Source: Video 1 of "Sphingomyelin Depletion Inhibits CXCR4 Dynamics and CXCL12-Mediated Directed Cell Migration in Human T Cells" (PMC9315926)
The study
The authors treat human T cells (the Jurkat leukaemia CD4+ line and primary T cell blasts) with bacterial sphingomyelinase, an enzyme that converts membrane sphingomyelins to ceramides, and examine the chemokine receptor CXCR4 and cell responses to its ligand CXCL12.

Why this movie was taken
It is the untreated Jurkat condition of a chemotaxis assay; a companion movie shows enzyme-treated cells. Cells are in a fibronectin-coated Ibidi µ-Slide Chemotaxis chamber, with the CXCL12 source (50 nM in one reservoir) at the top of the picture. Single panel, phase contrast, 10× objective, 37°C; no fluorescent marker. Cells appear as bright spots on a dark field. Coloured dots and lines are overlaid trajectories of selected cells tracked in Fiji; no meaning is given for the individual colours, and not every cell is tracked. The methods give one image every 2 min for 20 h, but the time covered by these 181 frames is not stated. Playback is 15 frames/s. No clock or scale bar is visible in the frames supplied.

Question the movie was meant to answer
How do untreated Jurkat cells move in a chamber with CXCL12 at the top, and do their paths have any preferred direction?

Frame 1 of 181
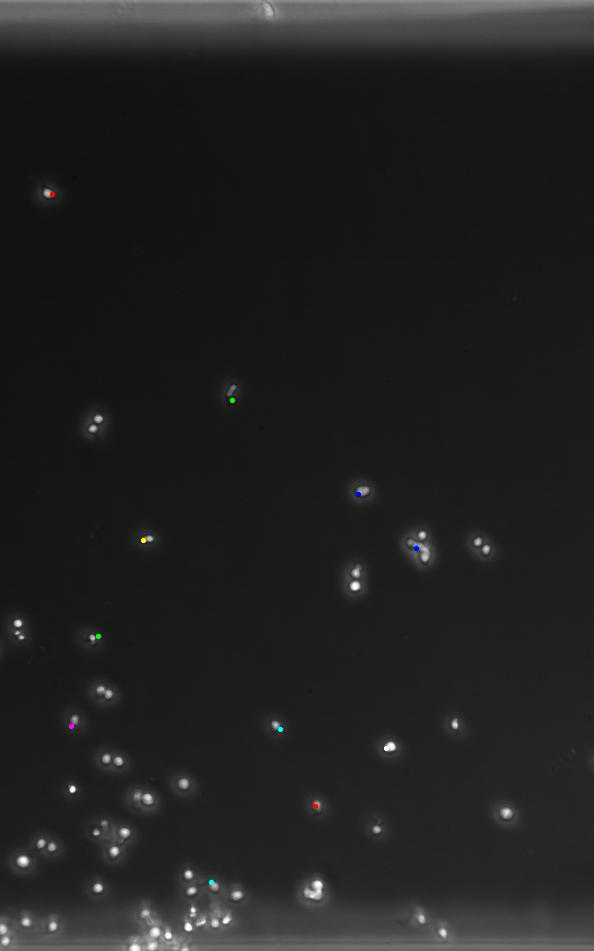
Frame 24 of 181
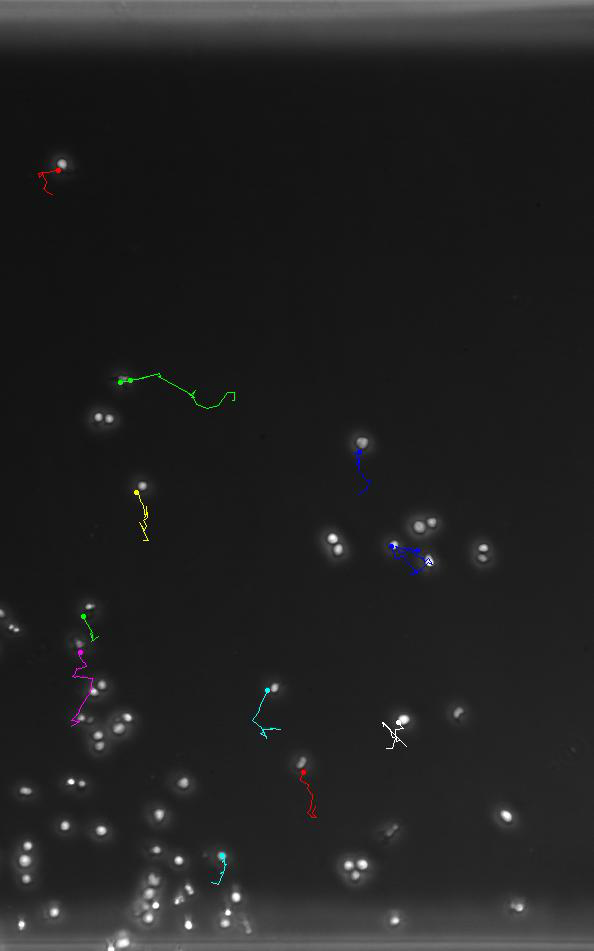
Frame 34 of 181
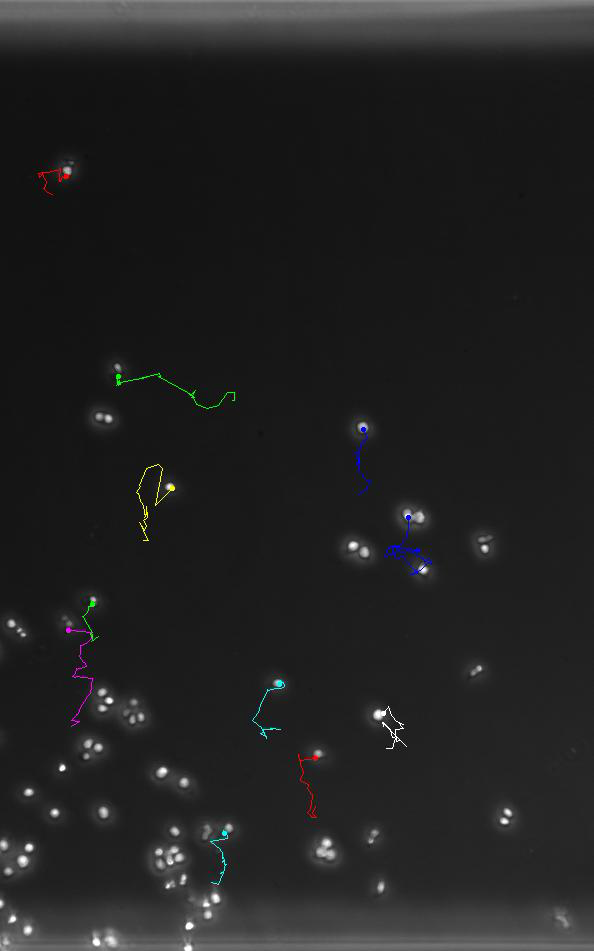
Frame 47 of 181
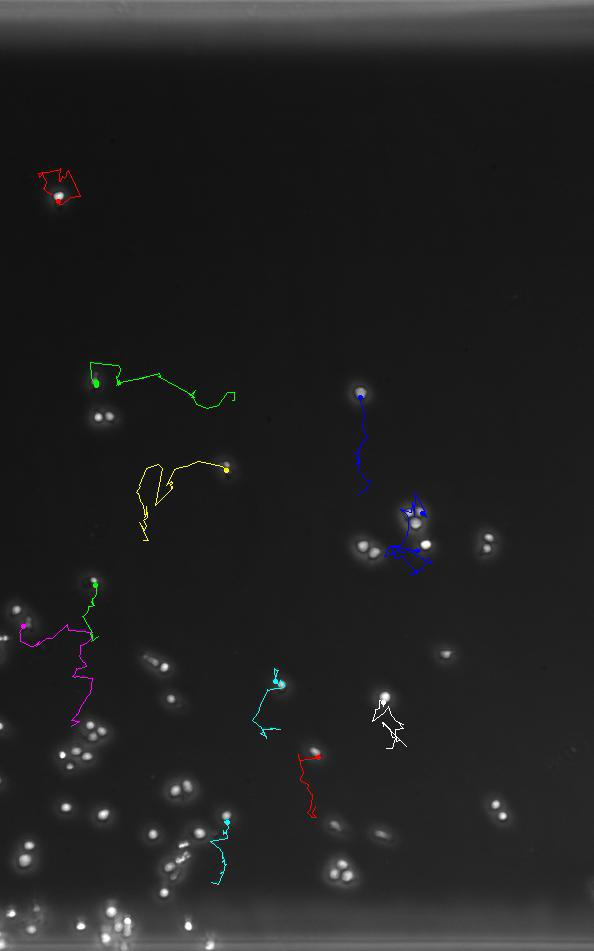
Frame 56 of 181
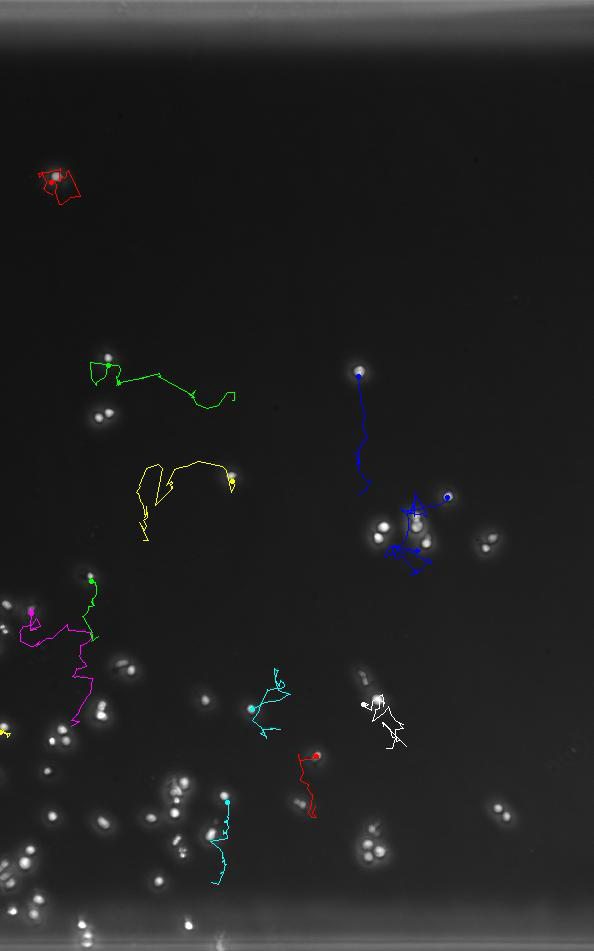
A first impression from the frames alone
A non-motile lineage: the mother cell, then both apparent daughters, stay at one spot for the whole movie. The contact sheets show one round cell at this spot from frame 1. It becomes two bodies between frames 31 and 34, and the two small, bright bodies are still there at frame 181 with almost no net displacement, although the pair's axis changes. Neighbours crawl many diameters in the same period. Non-motility may therefore pass to both daughters (low CXCR4 or integrin, or a cell-cycle or checkpoint state), or the split may be a failed division or a dying cell breaking up. The notes report the division but not the lasting arrest on both sides of it. Lineage inheritance is inference from one case.

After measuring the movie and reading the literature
Stationary cell divides, then both daughters apparently die
In one case of one, a T cell confined to one spot splits in two and, about 40 frames later, both halves shrink, brighten and almost stop moving as dying cells do, so most of the lasting stillness is better explained by death (not tested with a dye) than by an inherited failure to crawl.

No viability dye was used and there is one lineage, so death and inheritance are both untested. What follows is the best reading of one case.

The first reader saw a cell that stays at one spot, splits, and leaves two bodies there to the end. Place and split are right: one round cell near (505,815) px to frame 31, two equal bodies from frame 32, both there at 181, displaced by about one cell diameter.

The record is not one state. The mother jiggles about 3.9 px per frame without travelling: ordinary in step size, low in spread. Such confinement is not rare, with 14 of 95 other tracks having windows as confined. After the split, one body was already slow (2.0 px per frame) while the other swung around it.

From frames 68-70 both bodies brighten to saturation. One is irregular until about frame 84. Area falls by about 30% and halo by about 40% and neither recovers; group step falls from 3.7 to 0.7-1.0 px. Late bodies still move about twice as much as a fixed speck. One stationary pair elsewhere keeps changing shape and shows no lasting change of this kind, though its area dips briefly. A scan for brightening, shrinkage and slowing hits 3 of 57 tracks in this movie, two of them the daughters. The cut was set with that case in mind and they passed the area part narrowly. Shrinkage, brightness and loss of shape change are the usual look of a dying lymphocyte (established knowledge); I put joint death at about 75%.

So for roughly the last 95 frames stillness has an ordinary likely cause. The slow body before frame 68 leaves some room for a living non-motile state, but two daughters lying together are not two independent samples. No second clean division was found. The sequence was shown in 0 of 3 other movies; scan hits there were not inspected, and Video 4 was unreliable.

The source paper's text on this experiment and Figure 7 treat only directed migration. Supplementary Figure 2 measures viability in bulk after 3 h, with few PI-positive control Jurkat cells; it does not test a long film in serum-free medium. Correlated sister death is known in leukaemia cells under vincristine, and sibling fate concordance in B cells. One report has dying B cells moving faster, not slower.

The delay of about 36-40 frames is about 75 min at 2 min per frame, or about 4 h if 20 h span the film; the interval is not stated. What remains is a caution: non-motile bodies in this assay may be dead, and viability should be checked.

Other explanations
1. Inherited non-motility of a living lineage: about 10%. For: confinement before and after the split; body A slow from the start. Against: later joint condensation; the daughters remained beside each other, so they are not two independent samples; 14 of 95 other tracks contain windows as confined.
2. Mother dying and breaking up at frame 32: about 6%. Against: two equal round halves with undiminished halo and area for about 36 frames.
3. Living but rounded or quiescent daughters: about 7%. For: late motion is still about twice the speck jitter. Against: lasting loss of area and halo and of visible shape change.
4. Focus, gain or drift: about 2%. Against: one control pair and one fixed speck.
Causes not separable: mitotic fault, serum-free medium, light, or a mother already unhealthy.

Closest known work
Nearest: PMC6303304 (opened). MOLM-13 leukaemia cells in micro-trenches, phase contrast plus PI; sister times-to-death correlate under vincristine (r = 0.54). Same: leukaemia sisters dying at similar times. Differs: drug, dye, many pairs, another line.
PMC6139340 (opened): B-cell siblings with highly concordant division/death fates; no migration assay.
PMC3880260 (opened): tracked B-lymphocyte lineages; dying cells tend to shrink; cells fated to die moved faster, which goes against slowness foretelling death.
PMC2880079 (abstract only) and PMC10563152 (abstract only): heritable lymphocyte fates; label-free apoptosis detection.
Left as new: only that one untreated Jurkat pair does this in a CXCL12 chamber, without a dye. One search on sister motility found nothing on point, which does not show absence from print.

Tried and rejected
Automatic split search: 10 candidates, only the focal one a clean isolated division; the others were crowding, overlaps or overlay artefacts, so no sister correlation. First population tracker locked on to white overlay lines; such windows were removed. A check missed the control pair; a check replaced it. Slow compact bodies near (37,705) and in Video 2 were viewed but are not reliable lineages. Condensation scan: tracks are fragments of at least 50 frames, not whole cells; Video 4 hits show area ratios of 0.13-0.83 and repeats at one place, and are treated as unreliable. Near-static track ends are 3/57, 1/21, 29/130 and 20/62 in Videos 1-4: common in blasts, but their cause was not tested.

